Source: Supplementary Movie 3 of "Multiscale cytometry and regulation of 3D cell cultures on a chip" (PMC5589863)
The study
The authors build a microfluidic chip that holds about 500 droplets in fixed traps ("anchors", hexagonal wells in the chip surface), so that cells can be cultured in 3D, stimulated, stained and imaged in place. The main cells are H4-II-EC3, a rat hepatoma line used as a model of liver cells. Each 16 nL droplet starts with roughly 200 cells in culture medium mixed with liquid agarose, surrounded by fluorinated oil.

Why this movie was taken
It illustrates live imaging and automated image analysis of the cells in one anchor after the oil flow is stopped and the cells have sedimented. Right: bright field, no fluorescent marker; the red line is the software-detected edge of the cell group. Left: running plots of its normalized area (top) and shape index (bottom; 4π × area / perimeter², 1 for a perfect circle, near 0 for a line). The chip is kept at 37 °C. One image every 20 min; printed clock 0.0 to 23.3 hours. No scale bar is shown.

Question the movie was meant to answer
How do the arrangement, area and outline of the cells in one droplet behave over about a day?

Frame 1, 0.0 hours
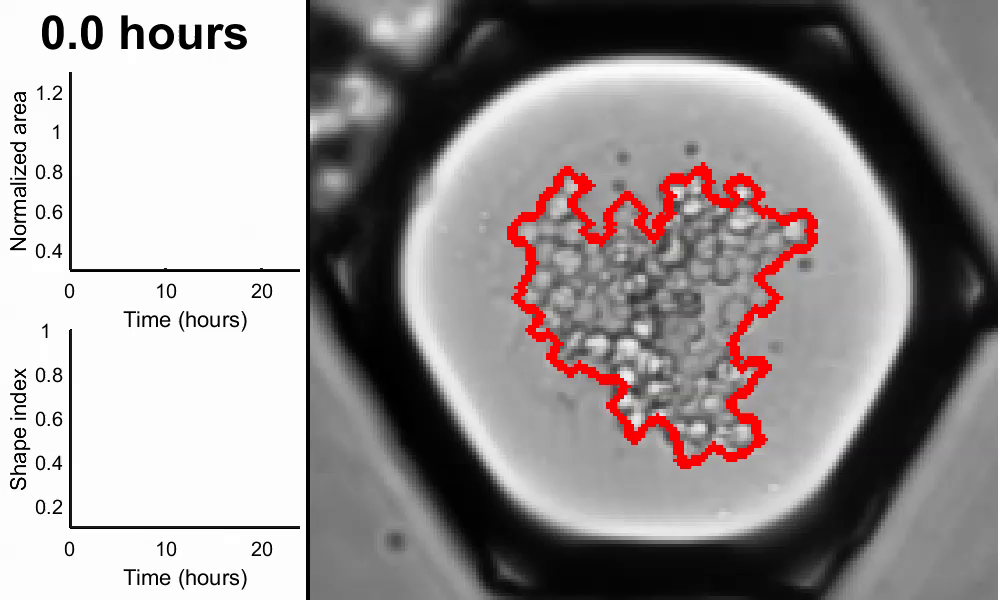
Rat hepatoma cells have just settled to the bottom of a liquid droplet and lie as a loose raft, touching but not yet bound into one tissue. Most are still round and individually distinguishable. The group's edge is ragged, with single cells or short chains jutting out, and a nearly cell-free patch remains inside the raft, so gravity rather than adhesion probably set this arrangement.

The droplet offers little to grip: its agarose is still liquid, and the surrounding oil is a fluid boundary that cells should not be able to spread on. The curved droplet floor probably also funnels them together. Their main attachment is therefore to one another. In other hepatocyte and hepatoma cultures, early contacts through matrix and integrins are followed by E-cadherin junctions, and cortical actomyosin then tightens the cells into a spheroid, rather as surface tension rounds a liquid drop. None of these molecules is labelled here.

The experiment asks whether and how fast this group reorganizes over a day. Compaction should reduce its projected area, while smoothing and rounding should raise the shape index. Both plots are still empty, but so indented an outline implies a low starting index. Area alone cannot separate tighter packing from cells piling into depth, or from cell loss.

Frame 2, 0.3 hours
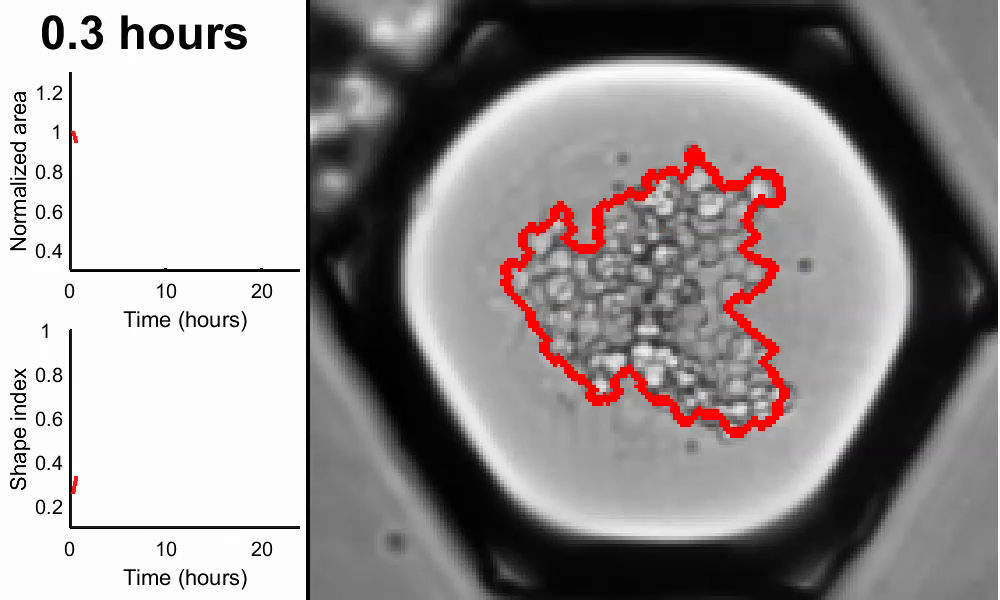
The raft turns as a unit and begins to tighten. Its arms swing counterclockwise by roughly 15-20° while the well stays put, and the main clusters keep their relative places. Shared flow left in the liquid droplet could carry touching cells around like this, and so could uneven pulling between cells; coordinated crawling is less likely with so little to grip. Moving together does suggest that at least weak contacts hold the raft, so my earlier "not yet bound" may understate its cohesion.

Some rearrangement accompanies the turn. Cells on either side of one of the two deep upper clefts have come together and closed it, while the other cleft and the sparse patch persist. Projected area falls to about 0.95 and the shape index rises from roughly 0.27 to 0.33, fitting early gap closure. Twenty minutes is short for mature cadherin junctions, so initial sticking and continued settling probably contribute. Most cells remain round and distinct: this is not yet a compact tissue.

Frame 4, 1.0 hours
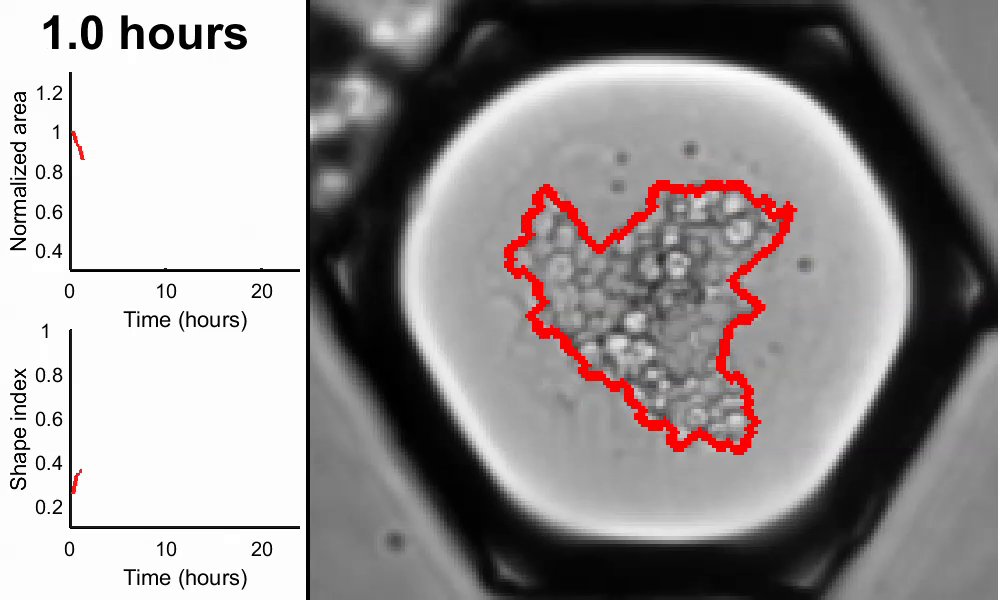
The raft keeps contracting, but unevenly: neighbouring groups of cells draw together at some places and pull apart at others. The notch along the lower-left edge fills in, leaving a nearly straight border, and cells on the opposite flank withdraw toward the sparse patch. The surviving upper cleft, however, opens into a broad V as the left lobe and upper lobe each consolidate. Area falls to about 0.86, yet the shape index creeps up only to about 0.36, so tightening is outpacing rounding.

That pattern suggests local cohesion has begun before tension spreads across the whole group, probably through new cell contacts and cortical contraction; sliding into depth could also shrink the footprint. The raft now turns clockwise, opposite to its earlier swing, which argues against a steady droplet flow and fits fluctuating drift or shifting pulls between lobes. Many round cells remain distinguishable, especially near the edges, so compaction is still early.

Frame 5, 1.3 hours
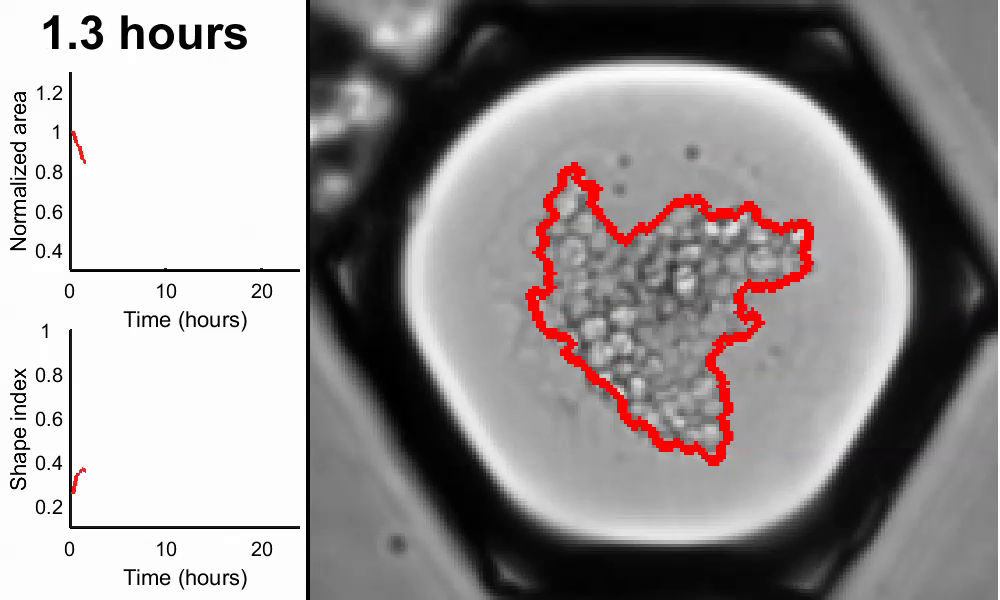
The raft keeps turning clockwise, by roughly 20°, but its reshaping has slowed. The lobes, the bright cells inside and the V-shaped cleft travel round together, each lobe by about 15-25°, so the aggregate now transmits force well enough to move largely as one body, although nothing here shows how mature its junctions are. Small specks nearby in the well have held their places since the start, through both the earlier counterclockwise swing and this one, so they are probably stuck to the chip and cannot report whether the droplet's liquid is swirling.

Cells appear to close in on the former sparse patch, which is smaller and harder to make out. Area slips only to about 0.85, while the shape index stays near 0.36 because the cleft persists and the right arm still juts out above a sharp notch. Filling interior space does little for the outline, so probably local adhesion still outweighs any group-wide tension that would round the raft. Most cells remain individually visible.

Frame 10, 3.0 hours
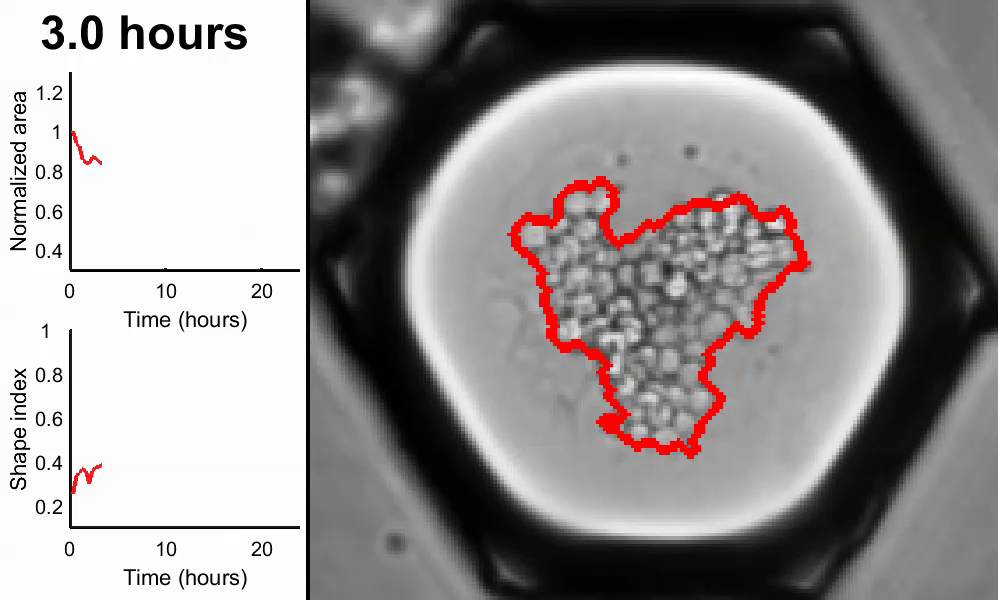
Compaction stalls while the raft reshapes: projected area wavers between about 0.84 and 0.87 and ends near its starting value. Its cells mainly change neighbours and relocate boundaries. The sharp notch beneath the right arm opens into a gentler slope, and distinct round cells now occupy the former sparse patch. Meanwhile a waist appears above the lower lobe, and the upper cleft narrows but persists, leaving three lobes. The shape index dips to about 0.31, then recovers to roughly 0.39; the dip matches a brief deep indentation beside the faint patch, which may partly reflect uncertain edge detection.

The steady clockwise turn gives way to rocking: the raft swings back counterclockwise by about 10° until 2.3 hours, then clockwise again by a similar amount, around a nearly stationary bright central cell. The right arm and left lobe finish close to where they began, while cells of the lower lobe end about 10° farther clockwise. New contacts probably hold the raft together but remain weak enough to let one part shift against another, without tension strong enough to round it.

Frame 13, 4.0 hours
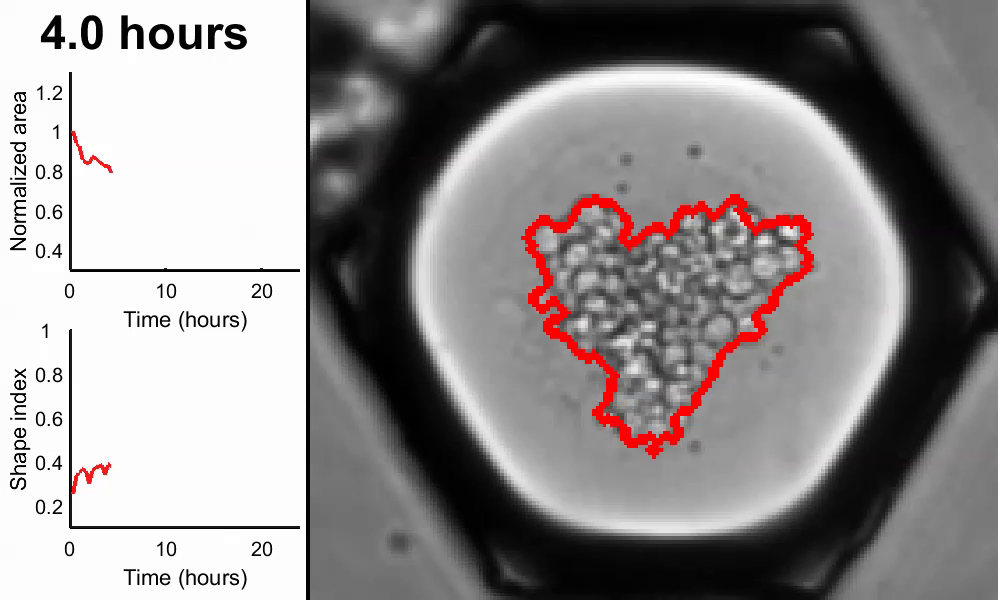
Contraction resumes after the stall, and it now works mainly by drawing in the lobes. Projected area falls from about 0.85 to 0.80, well below the first hour's rate. The lower lobe narrows and its right-hand cells pull inward, replacing the bumpy flank below the right arm with a nearly straight border. At the upper left, two protruding cells settle back into a single rounded cap. Dark specks come into view beside both lobes, probably fixed marks uncovered as the cells withdraw.

Smoothing of this kind fits growing cell-cell adhesion and cortical tension, acting on one stretch of edge at a time. The shape index still ends near 0.39 after a brief dip, because the upper cleft and the left side of the waist persist and a small new notch indents the left flank. The middle stays no darker relative to the cells around it, and its cell outlines remain as crisp as before, so the view gives no sign yet that cells are piling up in depth, although it cannot exclude it. The right arm and lower lobe turn clockwise only slightly, by about 5-8°, while the left lobe keeps its place.

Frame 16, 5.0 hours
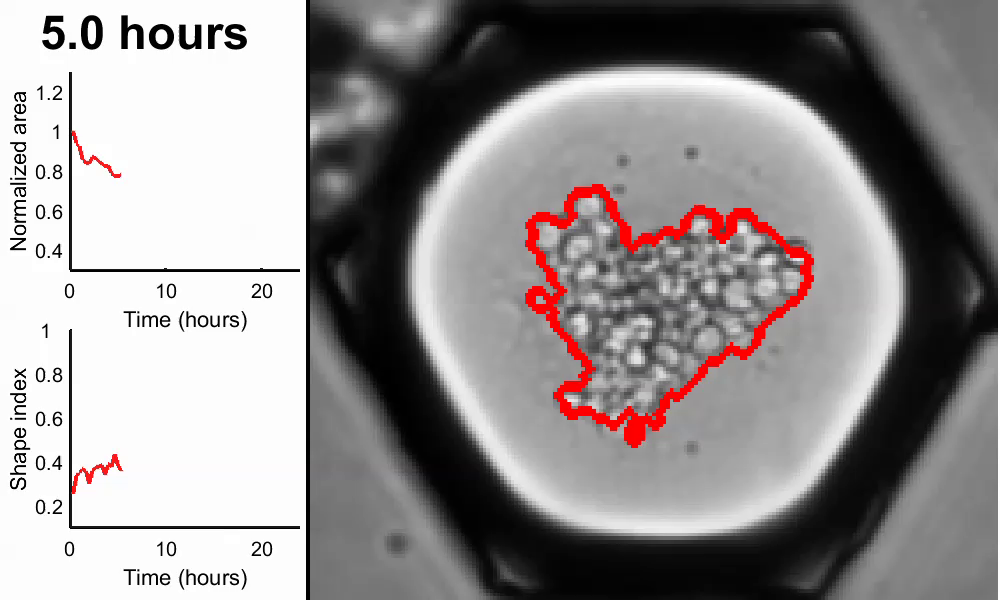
The aggregate keeps tightening slowly, mainly because the lower lobe is being drawn into the main body: it becomes shorter and broader, while area slips from about 0.80 to 0.78. The parts turn unequally. The right arm and central cells swing clockwise by about 10°, the lower lobe somewhat more, and the left lobe barely moves. The lower lobe therefore bends toward the left lobe across the waist, while the upper cleft stays open. Drift alone would not readily bend the raft this way, so cells probably pull or slide against one another through contacts that still yield; adhesion and cortical tension are likely drivers.

At the upper left, one cell again stands out as a knob, so the rounded cap I described earlier was not a lasting gain. The shape index peaks near 0.43, then drops to about 0.37, but this partly reflects edge detection, which briefly cut off cells along the upper border. Rounding remains unestablished.

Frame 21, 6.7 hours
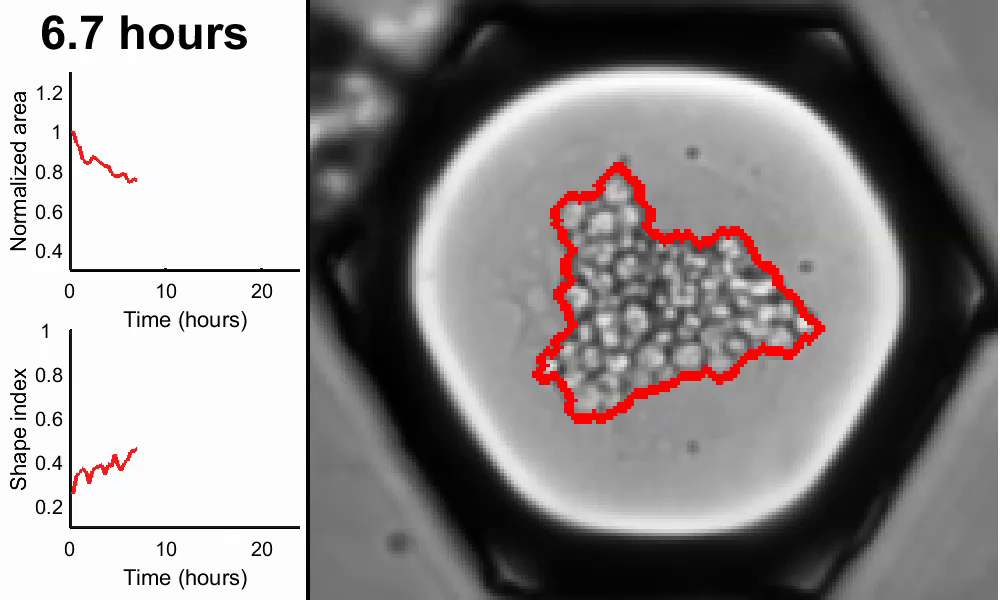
The aggregate now holds together well enough to turn almost as a solid body. It first swings counterclockwise by about 15°, mostly between 5.7 and 6.0 hours, then reverses and turns clockwise by about 40°, three quarters of it between 6.3 and 6.7 hours. All three lobes make that last turn by nearly the same angle, 30° or slightly more, and the central cells keep their relative places. So large a turn with so little deformation is more likely passive drift in the droplet than cell traction, but surviving it intact points to stronger contacts than when the lower lobe bent earlier.

Meanwhile the cells mainly tidy their border. Small protrusions on the left flank are absorbed and notches along the upper border fill, raising the shape index from about 0.37 to 0.46. Area falls only from about 0.78 to 0.76, its dip near 6.0 hours partly reflecting edge cells left outside the outline. Local adhesion and cortical tension probably drive this smoothing, yet the lobes and upper cleft remain.

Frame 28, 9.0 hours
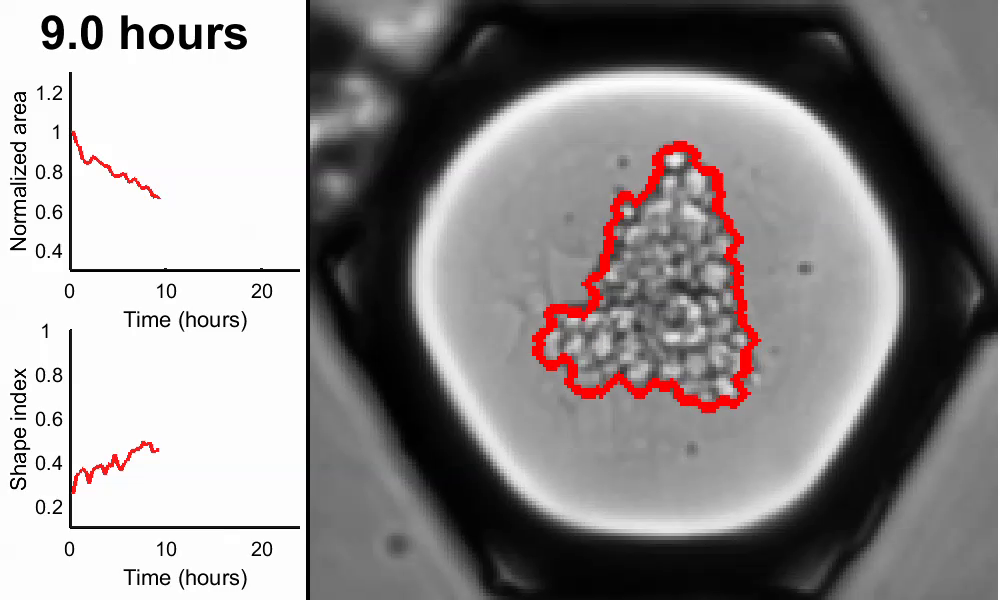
The cells compact faster again, taking projected area from about 0.76 to 0.67, mostly by narrowing the aggregate across its two blunt lobes. Those lobes draw closer together while the pointed arm keeps nearly its full reach, so the shape index climbs to about 0.49 near 8 hours, then slips to about 0.46. Growing adhesion and cortical tension probably pull the group in, but too unevenly to erase the arm and cleft. Cell outlines in the middle blur a little, which would fit some stacking in depth, but the middle does not darken, so the evidence for stacking is weak; a few edge cells left outside the outline slightly exaggerate the area loss.

Between 8.3 and 8.7 hours the whole aggregate swings counterclockwise by roughly 70-75°, then nearly stops. Its arm, lobes and cleft survive the turn in the same order, strengthening the case for passive rotation of a cohesive, unanchored body. Round cells still scallop the border, so the aggregate is not yet a smooth spheroid.

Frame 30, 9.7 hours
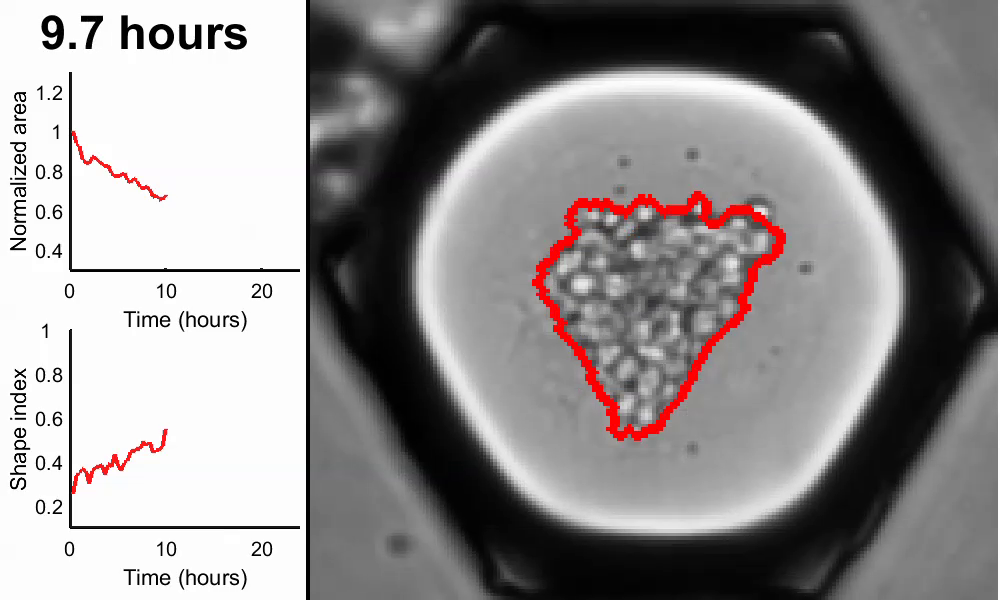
The aggregate now gains roundness by rearranging rather than by shrinking further: its shape index rises from about 0.46 to 0.55, almost all after 9.3 hours, while area stays near 0.66-0.68. The whole body turns clockwise by roughly 45-55°, mostly before 9.3 hours. Arm and lobes make that first turn of about 35° as one rigid piece; afterward the two blunt lobes turn about 10° more than the arm. The left lobe therefore swings slightly toward the arm, and border cells occupy much of the recess between them, leaving a bumpy but nearly straight border. The opposite flank also straightens, and the group becomes a blunt triangle.

Passive drift probably supplies the turn, since the parts share most of it. The small difference suggests that contacts still yield a little, and adhesion and cortical tension could draw cells into the recess and hold them there. Dark gaps among those cells suggest loose packing. The outline omits a cell at the arm's tip, slightly flattering the roundness.

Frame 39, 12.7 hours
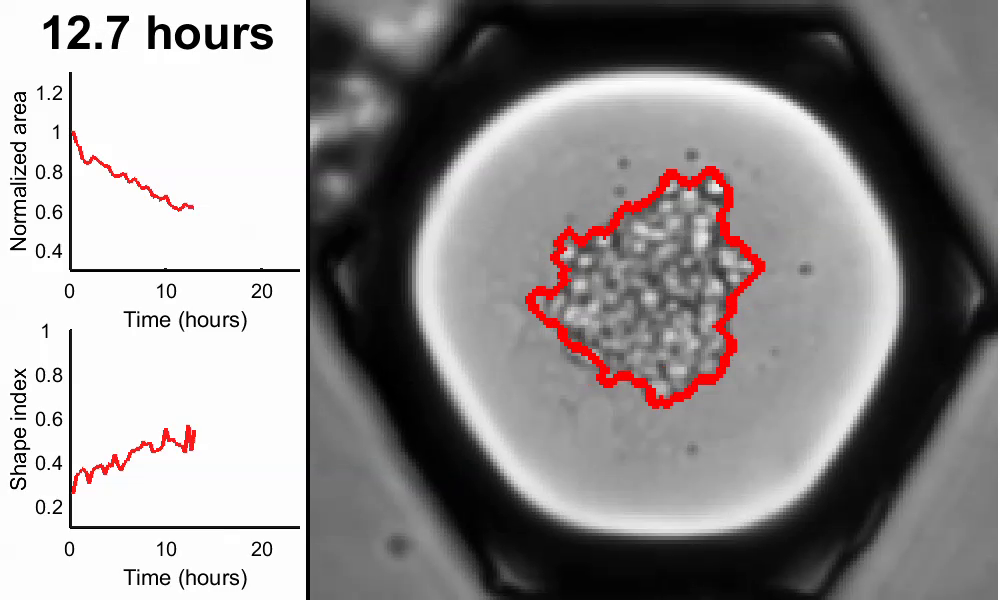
The cells finish another round of compaction, then pause. Until about 10.7 hours the whole triangle turns counterclockwise by roughly 30° while area falls from about 0.67 to 0.62. The aggregate's long axis shortens only gradually, by about a tenth across the interval, and a bright round cell stays at the arm's tip throughout; the arm looks suddenly blunter at 11.3 and 12.0 hours because the outline leaves that cell out. The round cells once resolvable inside now blend into a finer, blurred grain, as expected if cells flatten against one another or stack in depth. Cadherin adhesion and cortical tension are the probable drivers.

Afterward area holds near 0.62, but the body does not lie still: between 12.0 and 12.3 hours it swings clockwise by about 20°, and by 12.7 hours it has swung back. A turn undone so quickly, with cells keeping their places, fits passive drift. Rounding does not follow: a few cells have emerged as a knob on the formerly straight flank below the arm, where weakly held border cells may be squeezed out or shifting. The shape index drops to about 0.45, then jumps between 0.46 and 0.56, largely as the detected edge bridges or traces notches between border cells. The 0.55 I reported at 9.7 hours was therefore not a secure gain.

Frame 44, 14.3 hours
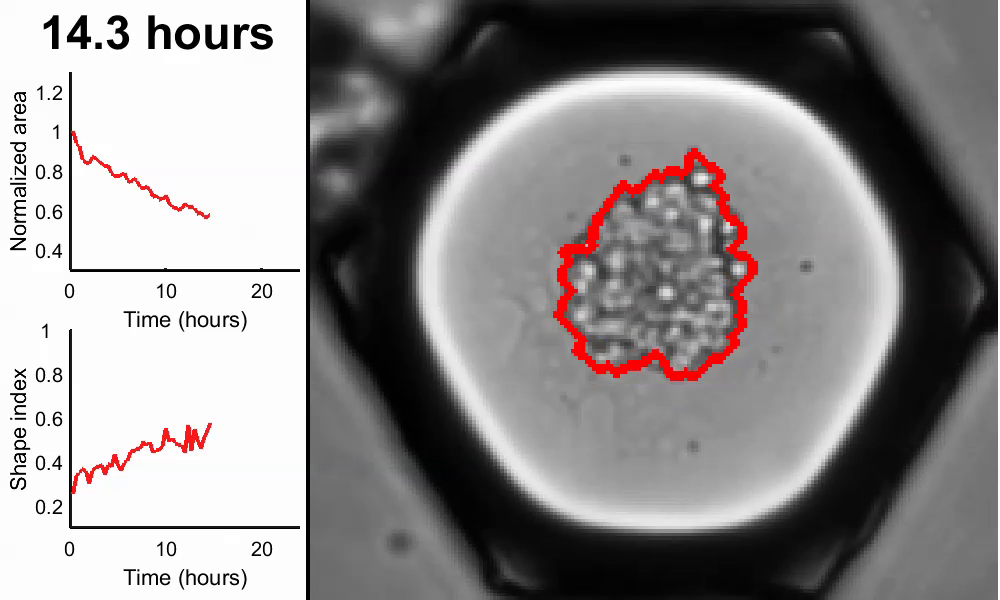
The aggregate resumes compacting after its brief pause, now mostly by taking back protruding border cells and narrowing from side to side. The knob on the right flank first stands out more sharply, reaching furthest around 13.3 hours. Its cells then fold down against the flank by 13.7 hours, though a dark seam still separates some of them from the body. The cells jutting from the left corner are drawn in over the same period. Neither group is visibly shed, so the knob cells I called weakly held kept enough contact to be recovered, probably through adhesion and cortical tension.

Projected area slips from about 0.62 to 0.57-0.58. The shape index first falls to about 0.46 while the knobs jut out, then climbs to about 0.57 as the triangle becomes a blunt oval. That barely exceeds earlier spikes, and a new notch between two bulges on the lower border shows that smoothing remains local. The main body turns little, so reshaping, rather than drift, dominates.

